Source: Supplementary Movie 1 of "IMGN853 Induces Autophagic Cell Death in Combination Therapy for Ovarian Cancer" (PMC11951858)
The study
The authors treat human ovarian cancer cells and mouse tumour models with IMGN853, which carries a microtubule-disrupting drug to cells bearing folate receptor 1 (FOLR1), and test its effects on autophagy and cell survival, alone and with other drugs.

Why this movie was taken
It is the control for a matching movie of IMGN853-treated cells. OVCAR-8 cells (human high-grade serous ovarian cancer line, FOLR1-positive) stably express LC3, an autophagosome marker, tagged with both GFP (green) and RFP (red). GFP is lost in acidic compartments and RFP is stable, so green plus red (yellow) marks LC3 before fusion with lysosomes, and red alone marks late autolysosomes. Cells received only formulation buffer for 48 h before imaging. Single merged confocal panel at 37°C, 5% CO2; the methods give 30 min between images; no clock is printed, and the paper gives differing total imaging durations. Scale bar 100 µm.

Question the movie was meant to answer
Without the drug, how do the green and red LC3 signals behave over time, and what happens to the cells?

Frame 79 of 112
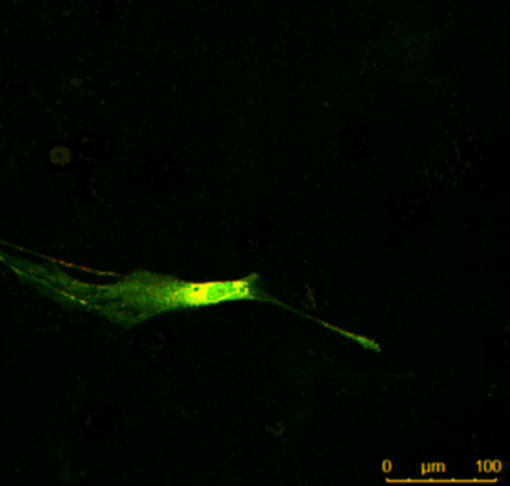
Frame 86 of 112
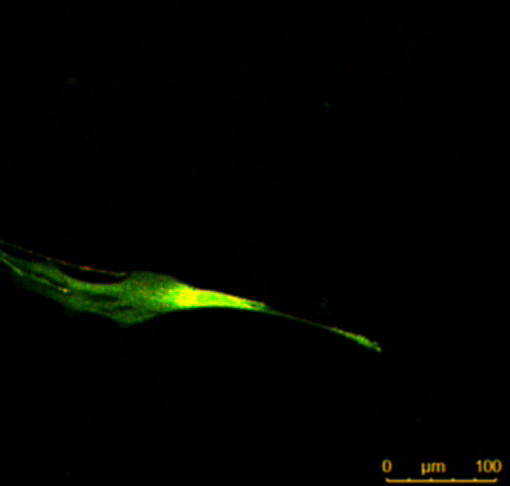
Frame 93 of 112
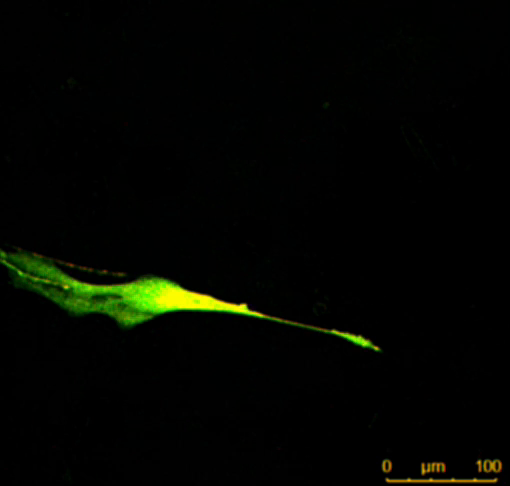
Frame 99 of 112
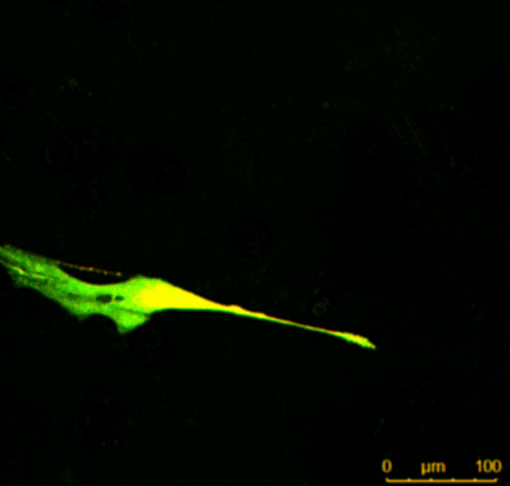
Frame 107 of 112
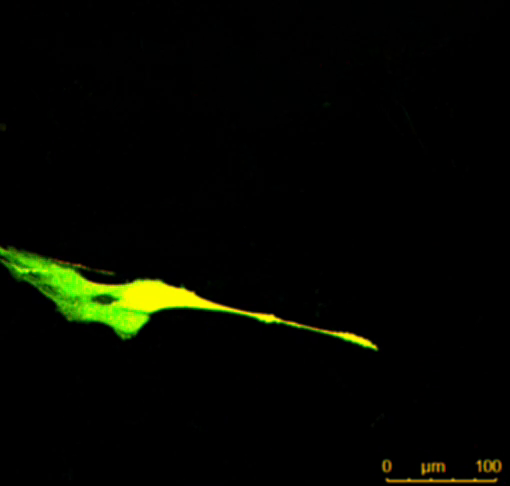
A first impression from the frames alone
Buffer-treated cell gains several-fold LC3 reporter over about 18 h before collapsing. Frames: trunk, tether and rear foot brighten in both tags from about frame 73 until the body clips, while the adjacent thin process and the field change far less. That argues against illumination, gain or background as the main cause. The rear foot barely changes area, so compaction alone does not explain it. The front is outside the field, so cytoplasm entering the field could add to the body total, but less easily to the thin tether. Inference: more reporter synthesis, including stress-driven promoter activity or relief of silencing, or failing LC3 clearance. Most neighbours look dark, so expression in this line may be unstable. A rise this large in an untreated control could be mistaken for an autophagy response.

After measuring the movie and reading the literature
One untreated cell brightens before it collapses
In the one untreated cancer cell filmed, a fluorescent autophagy reporter stayed steady for about 35 hours and then became several-fold brighter over about 20 hours, mostly as spread-out signal rather than dots, before the cell collapsed; why it brightened was not tested.

This is one cell in one control movie, and no test of cause was possible: there is no volume marker, no synthesis or turnover measurement and no unclipped data. Within that limit the first reader's observation holds.

For about 70 frames, roughly 35 h at the stated interval, the buffer-treated OVCAR-8 cell holds a nearly steady amount of tandem LC3 reporter. It then brightens in both colours. By frames 90-93, before most clipping, the whole visible cell has gained 3.1-fold and the foot, tether and trunk about four- to eight-fold. The displayed total reaches 5.7-fold in green at frame 111, when 45% of cell pixels are clipped.

Some measurements cut against a simple reading. The thin process beside the cell is not perfectly constant: tracked, it gains 1.2- to 1.4-fold. Foot area is unchanged at half maximum to frame 91, but grows 1.2- to 1.3-fold at a fixed threshold. So display effects and thickening may add a part, but they do not readily explain a several-fold rise. Inflow is unlikely, because the cell at the image edge stays dimmer than the rest.

The added signal is mostly, not wholly, diffuse. Between frames 71 and 91 the trunk mean rises 3.1-fold in green and 3.6-fold in red, and spot signal 1.7- and 1.9-fold. A scaled control confirms that proportional spot growth would have shown. Later frames cannot be used, because clipping blinds the filter, and the perinuclear zone was never testable. This weakens a late block of clearance without excluding it. More reporter being made is the best inference, at about 0.5. Colour balance is no proof: the trunk suggests fresh green-rich protein, the foot shows the reverse.

Frame 112 shows saturated lobes and beads over a faint footprint, most like death. The single treated cell shows falling red signal and no sustained rise. One cell each way cannot link brightening to death.

The source paper displays the bright cell as the last control panel of Figure 3E, without comment, and describes persistent puncta and mitosis. Supplementary Figures S3-S6 and Figure 4 do not show this experiment; S1 and S2 were not viewed.

The nearest opened paper describes CMV-reporter clones with dark and bright cells and rare switch-on events, with stable reporters drifting little. What remains new is one LC3 example before collapse. The useful lesson is modest: yellow brightening in this control is not, by itself, evidence of autophagic flux.

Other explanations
1. Reduced turnover or blocked flux, about 0.2. For: both tags rise and spots rise 1.7-1.9x by frame 91. Against: less than the 3.1-3.6x mean rise, while a late block should favour spots. The perinuclear zone, where such vesicles gather, is clipped; soluble LC3 turnover is untested.
2. Thickening, shrinkage or moving into the optical section, about 0.2. For: rear tapers into the tether around frames 83-90, cell later collapses, fixed-threshold foot area grows 1.2-1.3x. Against: half-maximum foot area unchanged to frame 91 with a 3.8x mean; the spread trunk brightens too.
3. Gain, illumination or display scaling as main cause, about 0.05. For: process rises up to 1.4x. Against: cell rises 3x or more before heavy clipping, debris spot flat. Nonlinear display may still distort the folds, especially red.
4. Inflow from the unseen front, about 0.03. Against: edge dimmer than the rest throughout; a brighter region beyond the edge cannot be seen.
5. Preparation for mitosis, about 0.02. The paper states that control cells complete mitosis. Against: the rise exceeds 2x and frame 111 is flat and spread. Frame 112 is clipped, so death is likely but not certain.

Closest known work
NEAREST OPENED: PMC4274012, CMV-YFP/CFP clones with dark and bright cells, rare switch-on/off, stable reporters drifting little over 120 h and short-lived ones fluctuating over hours. Same: unstable or mosaic transgene expression. Left as new: one tandem-LC3 ovarian cancer cell rising several-fold before collapse; only passages were read, so a similar single-cell rise there is not excluded.
PMC2843706 (opened): EGFP-LC3 soluble pools; autophagy induction lowers soluble relative to autophagosome-bound protein. Differs: no slow expression rise in the passages read.
PMC4547851 (opened): transcriptional bursting with short-lived luciferase in mouse cells.
PMC4417590 (abstract only): CMV-GFP silencing and reversal by drugs.
PMC11864668 (abstract only): GFP-LC3-RFP probe with an internal control.
PMC8534269 (opened, no matching passages).
Ten searches in all: no title or abstract opening returned described a diffuse LC3 surge before collapse. A limited search, not proof of absence.

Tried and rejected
Fixed-box process measure: apparent 2x step at frame 76, mainly the process extending into the box; tracking leaves 1.2-1.4x. Main cause by global gain or background drift: rejected by process, debris spot and background. Inflow of the dimmer visible edge material: rejected. My earlier claim that spot signal is flat: corrected. It rises 1.7x in green and 1.9x in red by frame 91, and the filter loses sensitivity once pixels clip. My earlier 5x diffuse figure to frame 111: dropped, since 53% of the trunk is excluded there. Exponential versus linear growth: foot favours exponential (r2 0.98 v 0.95), trunk does not; not decisive. Green leading red as RFP maturation lag: hint in trunk, opposite in foot. Figure 3E time labels: by eye only.

